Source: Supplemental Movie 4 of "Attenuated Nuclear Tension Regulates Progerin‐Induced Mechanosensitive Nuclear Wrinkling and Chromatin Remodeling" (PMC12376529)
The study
The authors study Hutchinson-Gilford progeria syndrome (HGPS), a premature aging disease in which an LMNA mutation produces a truncated prelamin A called progerin. They ask how progerin affects nuclear shape, forces on the nucleus and chromatin, using inducible cell lines and patient cells.

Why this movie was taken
It compares chromatin dynamics in living human dermal fibroblasts from a 3-year-old healthy donor (left, "3YR (Control)") and a 3-year-old HGPS patient (right, "3YR (HGPS)"). Cells were transfected with EGFP-TRF2, a telomere-binding protein; its fluorescence is shown in grey, and small spots are labelled telomeres. Coloured marks appear to be tracking trajectories added by software; individual colours are not explained. The larger structures are not labelled. Imaging was at 0.07 s intervals for 5 min; the printed clock runs from 0.00 to 299.60 s, and the file probably shows only a subset of time points. Scale bar 5 µm (left); the right bar has no printed value.

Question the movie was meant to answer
How do TRF2-labelled spots move over 5 min in control and HGPS cells, and does their movement differ?

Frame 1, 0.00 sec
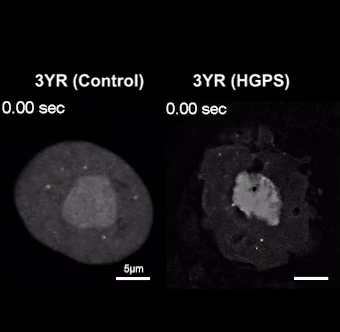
TRF2, part of the shelterin complex that caps chromosome ends, lets us use telomeres as beads for following chromatin movement in two living fibroblast nuclei. Telomeres jiggle thermally and through ATP-dependent activity, but the chromatin fibre and its attachments restrain them. A-type lamins help provide that restraint, both in the lamina and in the nucleoplasm. In HGPS, progerin stays farnesylated and anchored to the inner nuclear membrane, distorting the lamina, so the experiment asks whether chromosome ends then move differently.

The control nucleus is a smooth oval roughly 20 µm long, consistent with an evenly supported envelope. The HGPS nucleus has an angular, notched outline with faint lobes beyond one edge, as expected of a progerin-damaged lamina, though one nucleus cannot establish that cause. Both hold a few TRF2 foci over a diffuse haze, probably unbound EGFP-TRF2; most of a cell's telomeres must be out of focus or too dim. The large central body is probably a nucleolus collecting overexpressed TRF2. In the HGPS cell it stands out far more strongly, is ragged and contains a small cavity, and one focus sits at its margin. Tracking marks have barely begun, so mobility cannot yet be compared.

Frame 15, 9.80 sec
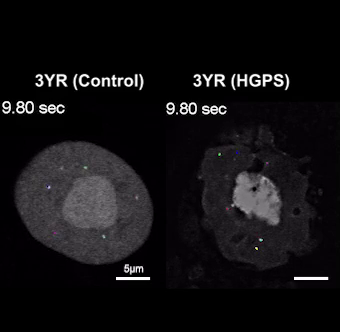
Over these ten seconds the telomeres in both nuclei rattle in place rather than travel, as expected of chromosome ends tethered to a long, crowded, viscoelastic chromatin fibre. Tracked TRF2 foci stay within roughly 0.1 to 0.2 µm of where they began, and their trajectories form compact knots instead of directed paths. Both envelopes and nucleoli hold position, so there is no obvious whole-nucleus drift or rotation carrying the foci along, although small displacements like these could still include slight cell movement or localisation error.

In the HGPS nucleus, the focus at the nucleolar margin remains there, consistent with a telomere lodged in perinucleolar chromatin, but ten seconds is too short to prove attachment. The two neighbouring foci below the nucleolus also keep nearly the same separation. No difference in mobility between the two cells is evident yet. If progerin loosens chromatin restraint, it would probably show over longer times, as HGPS telomeres spread beyond the small zones they now occupy.

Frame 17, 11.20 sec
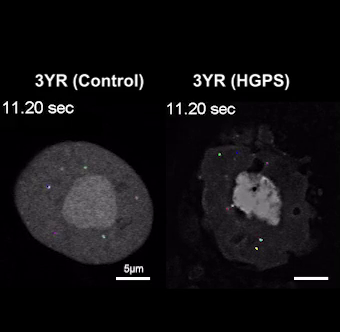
Over these 1.4 seconds the telomeres in both nuclei stay caged where they were, with no TRF2 focus making a resolvable step and no trajectory visibly lengthening. That fits constrained chromatin motion: in other mammalian cells, a telomere typically explores only around a tenth of a micrometre on this timescale, because the fibre it ends pulls it back, and displacements that small are barely resolved here.

Both nucleoli and envelopes also hold still, and the HGPS focus remains at the nucleolar margin. The faint untracked focus in the control nucleus persists in place, its slight change in sharpness no more than noise or a small shift in focus. Any loss of restraint caused by progerin therefore does not show as large, rapid jumps here, and a difference between the cells would have to build up over longer times.

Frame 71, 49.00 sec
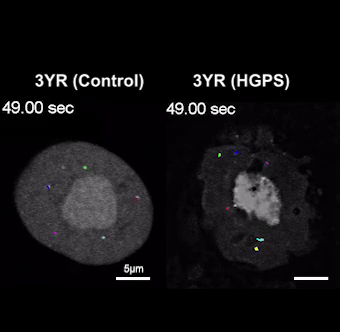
Over these 38 seconds some HGPS telomeres begin to roam beyond the small zones that held them, while the control telomeres stay caged. One of the two foci below the HGPS nucleolus leaves a sideways trail about 0.6 to 0.7 µm long, most of it laid down near 13 seconds and then retraced or only slightly extended. Two foci near the opposite edge also spread their tracks modestly, whereas control tracks remain compact knots, with only slight lengthening near the envelope.

The roaming telomere's close neighbour barely spreads, so whole-nucleus drift cannot explain the difference; local chromatin probably gives way there. That fits weakened restraint by a progerin-altered lamina, but the variation within this nucleus and the few foci make it only a first hint.

The untracked focus at the HGPS nucleolar margin stays bright and slides about 0.3 to 0.4 µm into the nucleolar edge without leaving it. That is what a telomere held in perinucleolar chromatin would do, although a nucleolar TRF2 deposit would look the same.

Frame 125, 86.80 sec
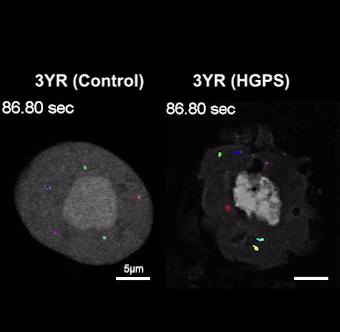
An HGPS telomere that carries no trajectory makes the largest move so far, travelling about 1.8 µm from beneath the upper envelope toward the nucleolus between 49 and about 78 seconds, then slowing beside another faint focus. A tracked telomere just outside its starting point stays behind, so the chromatin around the traveller, and not the whole nucleus, must have given way. A smaller release follows below the nucleolus, where the lower focus of the pair adds a diagonal spur of 0.3 to 0.4 µm near 70 to 73 seconds and then stops, while its neighbour's sideways trail hardly grows.

A focus beside the nucleolus widens its track into a small loop by 87 seconds, while one near the upper notch stays compact, so restraint is uneven within this nucleus. Weaker lamina or nucleoplasmic lamin tethering could produce such intermittent release, but so could local ATP-driven activity.

Control telomeres remain caged. The small shift near the envelope is close to localisation error or slight nuclear movement, and the faint untracked focus fades, probably by leaving the focal plane.

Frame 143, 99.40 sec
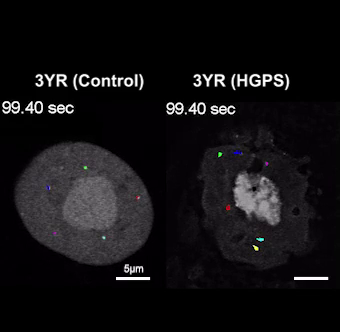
HGPS telomeres now mostly re-explore ground they have already covered, so their chromatin still holds them, though within wider cages than in the control. The focus beside the nucleolus stays on its small loop, lingering at the end nearer the upper envelope, and the sideways trail below the nucleolus keeps its length. Its neighbour adds almost nothing to its diagonal spur. Such returns suggest elastic recoil of the chromatin fibre, or diffusion within a bounded pocket, rather than transport in one direction.

One telomere near the upper HGPS envelope widens its range by roughly 0.2 to 0.3 µm, mainly sideways, while the one near the notch remains compact. Progerin-altered tethering could enlarge some cages without abolishing them, but local chromatin differences could do the same.

Control telomeres stay tightly confined, and their faint untracked companion stays hard to separate from the nucleoplasmic haze.

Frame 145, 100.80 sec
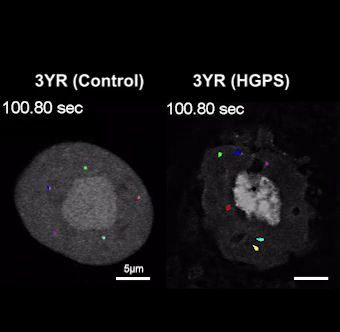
Telomeres in both nuclei stay within ground they had already explored during these 1.4 seconds, and no TRF2 focus makes a resolvable step. In the HGPS nucleus, the sideways trail and the diagonal spur below the nucleolus keep their lengths, as do the widened track near the upper envelope and the small loop beside the nucleolus. Even telomeres that roamed earlier are therefore held at this timescale, which fits occasional yielding of local chromatin better than continuous free diffusion. An interval this short cannot tell whether progerin-altered tethering or local activity causes that yielding.

Control telomeres remain caged.

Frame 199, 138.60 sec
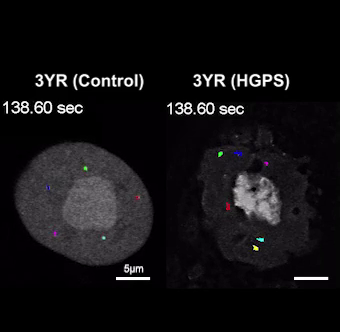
The HGPS telomere beside the nucleolus escapes its small loop and explores a new stretch of nucleoplasm alongside the nucleolar flank. Its track grows by about half a micrometre toward the upper envelope, mostly between about 113 and 119 seconds, then changes little, making it roughly 1 µm long. The nucleolus and the pair of telomeres below it show no matching shift, so local chromatin probably yielded, then held the chromosome end again within a larger or displaced cage. Weakened lamin tethering would permit this, but a burst of ATP-driven activity nearby could also cause it.

The other HGPS telomeres mostly retrace or thicken their tracks, and the one near the notch stays compact, so release remains sporadic and uneven.

Control telomeres widen their knots by only about 0.1 µm, close to localisation error. A faint untracked control focus shows briefly near 119 seconds, then fades, probably grazing the focal plane. The contrast between these two cells persists, though with few foci in each.

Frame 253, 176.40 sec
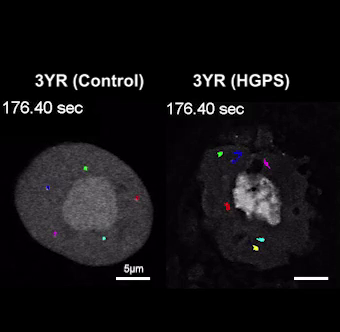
A tracked HGPS telomere near the upper envelope now breaks out of its cage. Between about 148 and 163 seconds, the telomere that had spread sideways hooks roughly 1 µm inward, with its TRF2 focus visible at the leading end. It enters ground that the untracked telomere beneath it crossed about 90 seconds earlier, so this part of the nucleus may offer a persistently weak or strained stretch of chromatin. The nucleolus holds still, which rules out simple nuclear drift, and progerin-weakened restraint would make such local yielding easier.

The telomere near the notch, compact until now, acquires a straight diagonal track well over 1 µm long, but in two abrupt, opposite steps near 153 and 162 seconds. Its focus is too dim to follow apart from its track, so tracking errors could have produced these steps, and its release is uncertain.

The telomere beside the nucleolus adds only a small side arm by 169 seconds, and the pair below stays put. Control telomeres remain caged, so the contrast between these two cells widens.

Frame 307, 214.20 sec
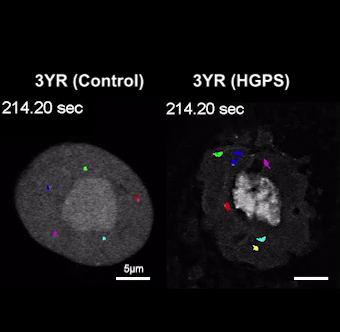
Release now passes to other HGPS telomeres, while the one that hooked inward works within its new territory, so chromatin is still yielding piecemeal. The outermost telomere near the upper envelope spreads its track sideways by roughly half a micrometre, away from its neighbour, gradually from about 189 seconds. That neighbour swings some way back sideways near 202 seconds, then returns and adds perhaps 0.3 µm farther inward late in the interval. The doubtful diagonal beside the notch adds almost nothing.

Below the nucleolus, the telomere with the sideways trail bends a short way toward the nucleolus from about 200 seconds, while its close partner stays put. These differing directions and start times again argue against nuclear drift. Weakened lamin restraint would allow such episodes, but the movie cannot show whether thermal motion or ATP-driven activity powers them.

Control telomeres remain in compact knots after more than 3.5 minutes, so their restraint lasts on this timescale too.

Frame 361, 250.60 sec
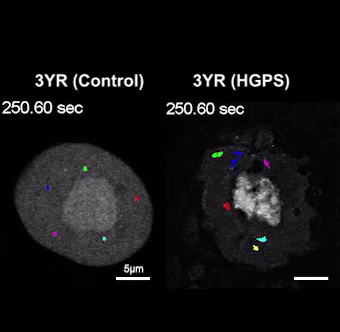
One HGPS telomere keeps working its way inward while most others stay in the territories they have already opened, so a local release can continue well beyond its first burst. The telomere that hooked away from the upper envelope adds roughly 0.5 to 0.7 µm in the same inward direction, mostly before about 227 seconds, and its track now spans about 3 µm. Its focus remains visible at the leading end, and it is following the route the untracked telomere took between 49 and 78 seconds. A shared route looks less like wandering within one enlarged cage and more like relaxation of one strained or loosely held stretch of chromatin. Progerin-weakened tethering could permit this, but the movie cannot identify the force.

Its outer neighbour mainly fills in its sideways range, and the telomeres beside and below the nucleolus barely expand theirs, so nuclear drift remains unlikely.

Control telomeres stay caged within a few tenths of a micrometre. A faint untracked control focus reappears near 232 seconds, then weakens, again suggesting movement at the edge of the focal plane.

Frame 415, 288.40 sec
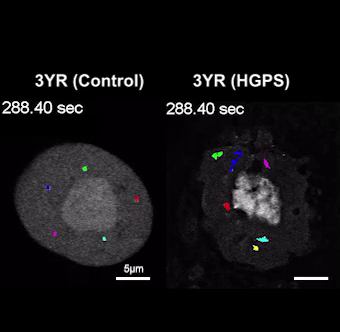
The inward-moving HGPS telomere gains ground once more and then seems to be held again, so its chromatin is still giving way in steps. Its focus advances by roughly 0.5 µm toward the nucleolus by about 267 seconds, and its track spans slightly more than 3 µm if both scale bars are equal. The advances follow one route and alternate with pauses and a partial return, which fits yielding of strained or loosely held chromatin, but a single constrained random walk could look the same.

Elsewhere in this nucleus, telomeres expand existing cages only slightly. The sideways-moving telomere below the nucleolus adds about 0.3 µm and the outermost one near the upper envelope widens its range a little, while the one beside the nucleolus and the pair's lower member hardly change.

Control telomeres remain within a few tenths of a micrometre after nearly five minutes. Greater, uneven mobility in this HGPS nucleus therefore fits progerin-weakened restraint, but one cell of each kind cannot separate that from cell-to-cell variation.

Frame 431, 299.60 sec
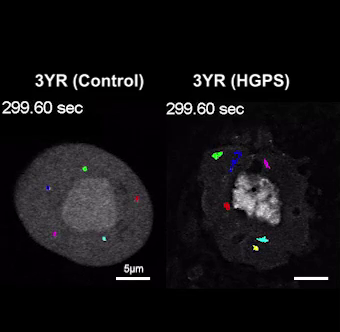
Telomeres in both nuclei end the movie held within ground they had already explored. During these last 11 seconds the inward-moving HGPS telomere makes no further advance, and the outermost one near the upper envelope only fills in its range. Local chromatin has therefore recaptured its chromosome ends for now, as it did between earlier releases.

Over five minutes, the tracked HGPS telomeres spread over roughly 0.6 to just over 3 µm, if the scale bars match, while the five tracked control telomeres stay within about half a micrometre. The control nucleus has itself drifted by 0.2 to 0.35 µm, which accounts for much of that. Restraint is not lost everywhere in the HGPS cell, because untracked foci at its edge and in its outlying lobes stay within about 0.2 µm. The HGPS chromatin thus seems to have larger, occasionally yielding cages in places, which fits progerin weakening lamin-based tethering, though local ATP-driven forces could contribute. Many cells, with mean-squared displacements corrected for nuclear movement, would be needed to generalise this contrast.

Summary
EGFP-TRF2 marks telomeres, whose motion reports how tightly chromatin and its attachments, including A-type lamins, hold chromosome ends. Over the first 10 s, telomeres in both nuclei rattle inside small cages. By 49 s, one HGPS telomere below the nucleolus has ranged over about 0.6–0.7 µm. Between 49 and 78 s a telomere without a trajectory travels about 1.8 µm from beneath the upper envelope toward the nucleolus. Others follow piecemeal: the lower one of the pair at about 70–73 s, the one beside the nucleolus at about 113–119 s, and one near the upper envelope at about 148–163 s. This last one continues inward along the untracked telomere's route until about 267 s, spanning just over 3 µm if the scale bars match. Between excursions, telomeres mostly re-explore the same ground, so HGPS chromatin still confines them within larger, occasionally yielding cages.

The five tracked control telomeres stay within about half a micrometre. By 299.60 s their nucleus has drifted by 0.2–0.35 µm, carrying the foci with it, so their own motion is smaller still.

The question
TRF2-labelled telomeres move differently in these two cells. Control telomeres remain caged throughout, whereas the six tracked HGPS telomeres explore roughly 0.6 to just over 3 µm, unevenly and in episodes. The difference is hinted at by 49.00 s, modest at 100.80 s, and clear at 214.20 and 299.60 s. The HGPS nucleus drifts by only about 0.1 µm and its tracks spread in different directions at different times, so whole-nucleus movement cannot explain them.

The movie answers clearly for these two nuclei, but only partly for control versus HGPS cells: it shows one nucleus of each and few foci. The straight track beside the notch grows in two abrupt steps and may be a tracking error. Weakened lamin restraint is plausible but untested here. In mouse fibroblasts, losing lamin A turns constrained telomere motion into normal diffusion, while ATP depletion slows motion without changing its type (PMC4560783). Lamin A/C binds TRF2 but progerin was found not to (PMC4235626). Against a simple loss of tethers, progerin increases telomere–lamina contacts (PMC8222272).

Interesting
First, two telomeres take the same route inward, about 90 s apart: the untracked one, then the long-range tracked one. They could share a strained or loosely held stretch of chromatin, or a channel between chromosome territories, or it could be coincidence. The shared path is clear, its cause uncertain. Three-dimensional tracking with chromatin and lamina markers, ATP depletion and progerin knockdown would separate these.

Second, faint TRF2 foci at the HGPS edge and in lobes beyond the main outline stay within about 0.2 µm for five minutes, as still as control telomeres. They may be telomeres firmly held in blebs, or TRF2 aggregates. Their stillness is clear, their identity is not; telomere FISH with DNA and lamin staining would decide.

Third, the HGPS nucleolus seems to grow coarser, but this is probably not reorganisation. Early on its signal is flat with very little frame-to-frame noise, as expected if it is saturated, and a pattern that is then fairly stable emerges as noise rises, probably through bleaching. HGPS fibroblasts do tend to have larger nucleoli (PMC5577202). Low TRF2 expression with unsaturated imaging of fibrillarin and NPM1 would test it.

